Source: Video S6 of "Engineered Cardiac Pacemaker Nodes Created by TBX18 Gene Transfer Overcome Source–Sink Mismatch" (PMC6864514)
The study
The authors make spheroids of about 1000 neonatal rat ventricular myocytes (NRVMs), transduced with TBX18 plus ZsGreen or with GFP alone as control. They pattern about 150 spheroids as an electrical "source" against a monolayer of untransduced NRVMs, the "sink", and ask which region starts the beats.

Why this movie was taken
It is one of the whole-construct optical mapping recordings, most likely a control GFP-spheroid coculture in design (i), where the source is enclosed by the sink. The treatment and design are not labelled. The tissue is loaded with the calcium dye Rhod2-AM, and signal changes report intracellular calcium; the movie is shown in false colour, starting from dark blue. Single low-resolution panel. Mapping was done on day 9 or 10, acquired at 500 frames per second; playback timing and scale are not given, and many frames are repeats.

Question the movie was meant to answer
Where does calcium activity start in the coculture, and what path does it take across the tissue?

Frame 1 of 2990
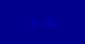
The construct is a sheet of neonatal rat ventricular myocytes, the sink, coupled to a source of about 150 myocyte spheroids, probably GFP controls enclosed by the sheet. In such myocytes, depolarisation opens L-type calcium channels, and the entering calcium triggers ryanodine receptors to release more from the sarcoplasmic reticulum. SERCA and the sodium-calcium exchanger then clear it, so each beat gives a Rhod2 transient that rises fast and decays slowly. Gap junctions pass current to neighbours, and the order in which cells light up traces the spread of excitation.

Neonatal ventricular cells can fire on their own, but a small group must supply enough current to bring its quiescent neighbours to threshold; a large sink drains that current and can silence it (PMC4244803). TBX18 is meant to push myocytes toward a pacemaker-like state. If this is the control, the movie asks whether unreprogrammed spheroids can lead, or whether beats begin in the sheet and invade them.

Rhod2 signal is at its floor nearly everywhere, but I do not read this as diastole. Sister recordings open with the same flat image and then jump, in one case straight to mid-beat, so this is probably a baseline image. The two barely raised central patches are compression-level and mark no initiation site.

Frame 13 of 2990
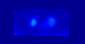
The recording proper has now begun, and the construct is in late diastole, with no beat under way. Rhod2 stepped up across the whole sheet at once, not outward from a site, so the step is probably the change from the opening baseline image to live data. The weak signal over the sheet follows the outline of the tissue and may be calcium still being cleared after a beat that came before the recording. If so, it should drain slowly.

Two separate groups of myocytes in the middle read higher than the tissue around them, one more than the other. They rose in the same step as the sheet, so nothing shows them starting a beat. They could be thick spheroids or poorly loaded tissue whose noise lifts the reading above the floor, or cells with raised diastolic calcium. Recruitment of neighbouring sheet cells would be needed to call either one a leader.

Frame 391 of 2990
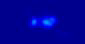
A first beat is just starting between the two central foci. Before it, the sheet spent a long diastole with its weak Rhod2 signal draining steadily to the floor, which fits the last calcium clearance after a beat that preceded the recording. No excitation spread from either focus in that time.

The foci brightened and dimmed in place, independently of each other and with no carry-over from one moment to the next. Their swings were more than ten times those of the sheet. That pattern is more likely noise in poorly measured tissue, perhaps thick spheroids, than local calcium release, though these frames cannot exclude small releases that fail to bring the sink to threshold.

The latest change is different. Tissue on the inner side of the weaker focus, quiet throughout diastole, has risen well above its own earlier range. These are probably the first cells of a beat; sustained outward recruitment would confirm it.

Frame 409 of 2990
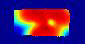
A regenerative beat has now captured most of the construct. Calcium rose first in myocytes near its centre, between the two foci and closer to the one that was weaker in diastole, so the inner-side rise was indeed the first cells of this beat. The front reached one long edge first, sent a narrow tongue to the opposite edge, then spread sideways from this T shape. Only two corners along that second edge remain unrecruited. The earliest tissue still holds high Rhod2 signal, as expected when calcium clearance outlasts conduction.

The foci do not lead: the front notched beside each, and the one nearer the origin remains a dimmer island inside activated tissue. Weak coupling or a high local current load could delay cells there, though a smaller Rhod2 change would look similar.

A central origin fits firing in or beside an enclosed source, but without a marked border I cannot assign it to spheroids. Unknown playback timing rules out a conduction velocity.

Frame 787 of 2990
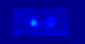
The beat has run to completion and the construct is back in diastole. Excitation reached the last two corners, so the whole sheet is coupled and no region was blocked. SERCA and the sodium-calcium exchanger probably did most of the clearing, and Rhod2 fell steeply before tailing off.

Recovery only partly followed activation. The centre and the long edge reached first fell early, as expected. The opposite long edge fired almost as early but stayed high: its transients lasted about 93 movie frames at half height, against about 70 along the first edge, and both its corners lasted longest of all. Cells there probably clear calcium more slowly or have longer transients, although thicker edge tissue could look similar.

The foci fell with their neighbours at half height and reappeared only as the sheet neared its floor, with the same unstructured swings as before. One is brighter now, but neither has recruited neighbours, which fits measurement noise better than slow calcium handling. No second beat has begun.

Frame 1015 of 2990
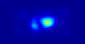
A second beat is starting in the middle of the construct after a full quiet diastole. Residual Rhod2 signal in the sheet drained slowly to its floor, then calcium rose abruptly in one compact patch between the two foci, overlapping the inner flank of the dimmer one. The rise far exceeds the earlier flicker and is highest in the patch's core, as expected if those cells fired first and are recruiting neighbours. The surrounding sheet has not yet fired.

The first beat also began between the foci, so this looks like a recurring central pacemaker. The silent interval argues against re-entry. No steady calcium ramp preceded the rise, but Rhod2 would miss a slow pacemaker depolarisation.

The persistent focus stays at its diastolic level, so it is not leading. I was too quick to exclude the dimmer focus, since its inner edge may contain the initiating cells. Whether those are spheroids remains unmarked.

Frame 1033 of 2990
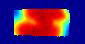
The second beat has grown from its central patch into a regenerative wave that has captured most of the construct. A second peak appeared soon after the first, between the persistent focus and its nearer long edge, while the tissue between the two peaks was still lower. Those cells fired only about 3 movie frames after the central patch, against about 12 in the first beat, and before the tissue separating them. That is too early for the slow spread seen before, so this is probably a second initiating site, or one reached by a fast path this view does not resolve. The persistent focus itself fired later than both.

The merged front reached both long edges and ran sideways, with a lobe leading from the second site. Two diagonally opposite corners still lag, whereas in the first beat both late corners lay along one edge. The extra site explains that change of exit path better than altered coupling.

Notches again remain on both flanks. Cells in a concave front receive current from several sides and should catch up quickly, so slow local conduction is likely there, unless their Rhod2 change is simply smaller.

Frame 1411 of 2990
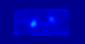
The second beat has finished and the construct is back in diastole, with no third beat begun. Excitation reached the lagging ends, then Rhod2 fell steeply and tailed off as calcium was cleared. It dipped lowest first between the foci, beside the dimmer one and overlapping the patch that started this beat, as expected if cells that fire first recover first.

Activation order again does not explain all of the recovery. The same long edge was recruited early yet stayed high late, as did a corner on it that had fired before the lagging corner at the same end. A second repeat strengthens the case for longer transients or slower calcium clearance there, although thicker edge tissue could look similar.

The persistent focus stayed high longer than the sheet, whereas the dimmer one fell with its neighbours. Both then returned to their unstructured diastolic swings without recruiting anything. The two beats started about 620 movie frames apart; a steady pacemaker would fire next near frame 1640.

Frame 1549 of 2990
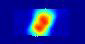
A third beat has begun in the middle of the construct, earlier than I predicted from a steady pacemaker. Rhod2 stayed near its floor until shortly before this frame, then rose abruptly, roughly 530 movie frames after the second onset rather than 620. If playback is uniform, the pacemaker cells fire irregularly, as loosely driven neonatal myocytes often do.

Calcium is highest in two joined cores between the old foci, one toward the dimmer focus and one beside the persistent one, toward its long edge. The two were already separate as they rose: the core by the dimmer focus led by only 1 or 2 movie frames. In the first beat, excitation took about 8 to get from the one place to the other. Two near-synchronous initiating groups are therefore likelier than one origin recruiting the second. The wave already reaches both long edges as a slanted band, while both ends remain in diastole.

Both foci sit at the band's flanks and lag it, and their flicker beforehand recruited no neighbours. A central origin fits an enclosed source, but its borders remain unmarked.

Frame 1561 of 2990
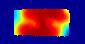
The third beat has become a regenerative wave that has recruited nearly the whole construct, with only two diagonally opposite corners still rising. The two central cores merged into one column of high Rhod2 signal joining both long edges, and from then on acted as one source. The front then ran toward both ends mainly along the long edges. A lobe on each flank led, along opposite edges in line with the slanted starting band, and the trailing sides filled later. The late corners therefore seem to inherit the tilt of the onset, as in the second beat, which also had two early sites.

Cells midway along each flank again lagged, then rose quickly as the lobes passed on either side, so they were delayed rather than blocked. Notches in all three beats suggest a fixed feature of the tissue, probably weaker coupling or a higher current load near the old foci, or faster conduction along the edges. Those cells still read below their neighbours, so a smaller calcium transient remains possible.

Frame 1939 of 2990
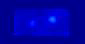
The third beat has finished and the construct is back in diastole, with no fourth beat begun. Both lagging corners were recruited while the centre was still near its peak, so conduction again captured the whole sheet. Rhod2 then fell steeply and settled in a long tail, probably as SERCA and the sodium-calcium exchanger cleared the calcium.

Recovery again departed from activation order. The same long edge stayed high although it fired early, and one corner on that edge outlasted the late-firing corner at its own end. Three repeats, after waves of different shape, point to a local tissue property, such as slower calcium clearance, longer transients or thicker, dye-rich tissue.

Both foci resurfaced in the tail. The dimmer one is momentarily the brighter, but over this diastole the persistent one has read higher most of the time, so the swap is only flicker. Neither recruited neighbours. From the earlier intervals, the next beat is due around frames 2060 to 2160.

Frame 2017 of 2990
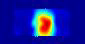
A fourth beat has begun in the centre of the construct, again earlier than I predicted. Rhod2 first rose in one compact patch between the foci, overlapping the inner flank of the dimmer focus, at essentially the site that led the first three beats. Its first rise was hard to tell from focal flicker, but it recruited neighbours, so it counts as the onset. The wave now reaches both long edges while both ends remain in diastole. Calcium is highest close to the starting patch, in a core stretched toward one long edge.

The second site, beside the persistent focus, did not start with it this time. It fired about 9 movie frames after the centre, close to the delay in the first beat and far more than the 2 or 3 of the second and third. Ordinary spread from one origin therefore suffices here, which makes the short delays in those two beats stand out as near-synchronous firing.

Onset intervals have shortened from about 620 to 530 to 465 movie frames. If playback is uniform, "irregular" now fits less well than gradual acceleration, perhaps through warming or changing pacemaker currents, though three intervals are few.

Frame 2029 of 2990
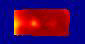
The fourth beat has become a regenerative wave that has recruited almost the whole construct. The starting core first grew into a column joining both long edges, then the front ran toward both ends. The end nearer the core fired first, as distance alone predicts. The far end is still rising, and its last cells lie midway along that end, not at a corner.

On each flank, lobes along both long edges advanced nearly together, without the tilt of the third beat, which supports my guess that the tilt came from its onset. The notches between lobes returned, and their inner tips became dimmer islands at the two old foci. A fourth repeat strengthens the case for a fixed delay there, probably weak coupling or a high current load. One island then rose almost to its neighbours' level, so a smaller calcium transient is now less needed to explain that site. The other island still lags, so both explanations remain open there.

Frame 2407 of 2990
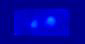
The fourth beat has finished and the construct is back in diastole, with no propagated fifth beat. The sheet's Rhod2 signal fell steeply, then tailed off as calcium was cleared. Recovery came first in the central tissue beside the dimmer focus, near where this beat began. Its transients lasted about 64 movie frames at half height, shorter than the 70 typical of the sheet, so firing early is not the only reason. The last-fired end recovered late, but so did one long edge and corners at the end that fired earlier. A local difference in clearance or transient length remains likely, though thicker tissue could mimic it.

The lagging, persistent focus stayed above its neighbours as they recovered, for much longer than its small activation delay explains. Its raised and noisy diastolic signal probably adds to the reading. The other focus looks brighter at this moment, but over the whole diastole it has read lower, and neither shows outward recruitment. A repeat of the last 465-frame interval would put the next onset near frame 2480; further acceleration would bring it sooner.

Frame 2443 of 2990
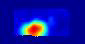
A fifth beat has begun off-centre, beside the focus that lagged in the fourth beat and on its side facing the nearer long edge. This is the second site that peaked early in the second and third beats, and it now leads. The focus itself brightened, partly dimmed and brightened again beforehand without recruiting neighbours, and it rose later than the cells beside it, so it is not the leader. The wave spread to the near edge and toward the nearer end. The opposite long edge, the far end and the usual central patch remain in diastole. The wave's straight inner border follows a compression block, so I do not read it as conduction block.

Two groups of cells therefore seem to compete, and whichever reaches threshold first captures the sheet. In rat atria, too, the leading site moves between two competing pacemaker regions as rate changes (PMC7770336). The other focus takes no part.

The onset interval is now about 425 movie frames. Continued shortening supports gradual acceleration, if playback is uniform.

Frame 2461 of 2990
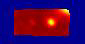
The fifth beat has captured nearly the whole construct, leaving only the far corner diagonally opposite its origin still rising. The wave ran along the nearer long edge, reached the nearer end first, and sent a tongue between the foci to the opposite edge. The usual central patch lay in that tongue and fired about 13 movie frames after the origin, so this time it was invaded. Fronts from the tongue and the near edge then closed around the far focus.

The near focus became the tip of a notch while cells on both sides fired, as expected for tissue that does not lead. It has since almost reached its neighbours' Rhod2 level. The far focus is still a dimmer island inside activated tissue, although last beat it nearly caught up. The lagging focus has thus swapped with the side of origin, so delayed activation explains both sites better than small transients. Probably each is a weakly coupled or heavily loaded spot, excited late from its surroundings.

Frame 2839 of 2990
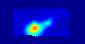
A sixth beat has begun at nearly the same off-centre site as the fifth, between the near focus and its long edge. The sheet first completed recovery: Rhod2 fell steeply, then tailed off to its floor, with the late-firing corner holding signal. The origin-side long edge and its corners also stayed high despite firing early, so that local difference persists.

The near focus flickered through diastole, once falling to the sheet's level, without recruiting neighbours. Calcium then peaked beside it, toward the edge, and the wave has just reached that edge. A thinner arm extends to the inner flank of the far focus, the central patch that led the first four beats. In the fifth beat that patch fired late, so its early rise here suggests it was close to threshold on its own, or that cells along the arm are better coupled. Both ends remain in diastole.

Two consecutive starts here suggest these cells now outpace the central site, rather than the origin changing at random. The onset interval is about 400 movie frames, so the shortening continues but by smaller steps, fitting acceleration that is levelling off if playback is uniform.

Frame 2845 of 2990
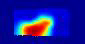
The sixth beat is now clearly regenerative. Calcium in the origin cells has climbed close to its peak, and the wave is spreading along the near long edge in both directions, by about the same distance each way, with its leading rim almost at the nearer end. The opposite edge and far end are still in diastole.

Activation is strongly uneven. The thin arm has become a broad tongue with a large transient in the central patch, so it was real recruitment. That patch fired about 5 movie frames after the origin, against 13 in the fifth beat, and as early as tissue much nearer the origin. Probably it fired almost on its own and the two fronts merged, though a fast path along the arm is possible. Directly inward from the origin, past the near focus, the front has barely advanced, although compression may straighten that border.

The fifth beat also filled slowly past the near focus. This repeat supports a fixed feature of the tissue, probably weak coupling or a high current load there. Refractoriness is less likely after a long diastole.

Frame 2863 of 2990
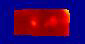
The sixth beat has captured almost the whole construct, leaving only the far corner diagonally opposite its origin still rising, the same last corner as in the fifth beat. Two starts from nearly the same site therefore end in the same place, as distance from the origin predicts. The tongue reached the opposite long edge while tissue beyond the near focus was still low. That pocket then filled quickly, so the uneven conduction was delay rather than block.

The far focus again formed the tip of a notch between two lobes, then rose close to its neighbours' Rhod2 level, which supports late activation there. The near focus also reads just below its neighbours while they have climbed further. The gap is only about twice its usual moment-to-moment swing, so I do not take it as a smaller calcium change; delay plus noise in poorly measured tissue is enough to explain both sites so far.

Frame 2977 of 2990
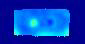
The sixth beat has finished and the construct is relaxing toward diastole, with no seventh beat begun. Excitation reached the last corner, then Rhod2 fell steeply and slowed into a tail. The origin cells beside the near long edge recovered early, but the central patch on the far focus's inner flank fell before them although it fired later. It stayed below the sheet for some 75 movie frames, too steadily for noise. Its transients lasted about 64 movie frames, against 70 for the sheet, and were also short in the fifth beat, which it did not lead. Central cells therefore probably clear calcium faster or have shorter action potentials.

The last-fired corner stayed high for a while. Much of the origin-side edge and its corners again outlasted the sheet, so their local difference in clearance or thickness persists. The near focus, level with its neighbours at full activation, then stayed above them with its usual swings.

Across six beats, one central site led at first, a second site near one edge joined it and then led, and every beat captured the whole sheet. That fits an enclosed source leading, but no marker identifies the initiating cells as spheroids.

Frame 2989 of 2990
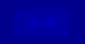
The myocytes probably did not change state here: the construct's Rhod2 signal fell from mid-tail to its floor almost at once, everywhere within about two movie frames, then held still. SERCA and the sodium-calcium exchanger cannot plausibly account for this, since every earlier tail drained gradually and unevenly, with one long edge and its corners outlasting the rest. Here those slow regions, the raised near focus and the dipped far focus all vanished together. The recording more likely ended, with a jump to a baseline image. The faint patches at the old foci resemble the opening frame, while the weak outline and corner remnant look like compression residue, so none of these is a new initiation site.

The last part of the sixth beat's recovery therefore goes unseen. At roughly 400 movie frames per beat, a seventh would have been due near frame 3230, so its absence says nothing about whether pacing continued or the acceleration levelled off.

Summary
Coupled ventricular myocytes turn local firing into a tissue-wide beat: depolarisation triggers calcium release, gap junctions pass current to neighbours, and calcium clearance restores diastole. Rhod2 shows the calcium step directly; the electrical steps are inferred. Six beats began near frames 391, 1015, 1540, 2005, 2435 and 2835, and each captured most of the construct within about 15 to 22 movie frames before the signal fell steeply and tailed off. A central site, between two small foci and nearer the dimmer one, led the first four beats. A second site, between the other focus and its nearer long edge, fired almost with it in beats two and three and led the last two. Waves usually reached one or both long edges first, ran toward the ends and finished at an end or corner. The foci flickered without recruiting neighbours and often fired late, beside notches in the front that later filled. Onset intervals shortened from about 620 to 530, 465, 425 and 400 movie frames, so the tissue accelerated if playback is uniform. The near-empty opening and closing images are probably baseline frames; the weak signal draining before the first beat is probably the tail of an earlier one.

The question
The movie answers this partly. Calcium activity starts at the central site (frames 391, 1015, 1549 and 2017), with the second site joining at 1021 and 1549, then at the second site (2443 and 2839). It spreads outward to the long edges and along them, reaching the ends and corners last (409, 1033, 1561, 2029, 2461 and 2863). The route varies with which site fires and bends around slow spots at the foci. A central origin fits an enclosed source driving its sink, but plain neonatal rat monolayers also start beats from one to three changing sites (PMC4452796). No marker outlines the spheroids, and treatment and design are unlabelled. The movie therefore cannot show which cells initiate, whether GFP controls can lead, or how fast the wave travels.

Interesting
1. Two sites appear to compete. The second fired about 12 and 9 movie frames after the centre in beats one and four, but only about 3 in beats two and three, too soon for the same spread. It then led as intervals shortened. In rat atria the leading site also moves between two regions as rate changes (PMC7770336). I am fairly sure of the shift, less sure that the sites are independent, because a hidden fast path could link them, and less sure of the acceleration because playback is uncertain. Longer timestamped recordings at controlled temperature, with If blocked or the tissue between the sites cut, would test this.

2. Both foci flickered randomly, equally in the tails and in diastole, which points to noise in poorly measured tissue. The conduction delays near them are better supported: notches recurred, and in the fifth beat the focus farther from the origin fired about 5 movie frames after its surroundings (2461). They may be weakly coupled or heavily loaded spheroids; that cause is a guess. Voltage mapping with spheroid labels and connexin-43 staining would help.

3. Transient length is local. One long edge and its corners lasted about 86 to 100 movie frames at half height in every beat, against about 70 for the sheet, while the central patch shortened to about 64, even when it did not lead. Calcium clearance or action potential length may differ; edge thickness is an alternative. Confidence is moderate. Ratiometric calcium imaging, thickness measurement and SERCA staining would separate these.

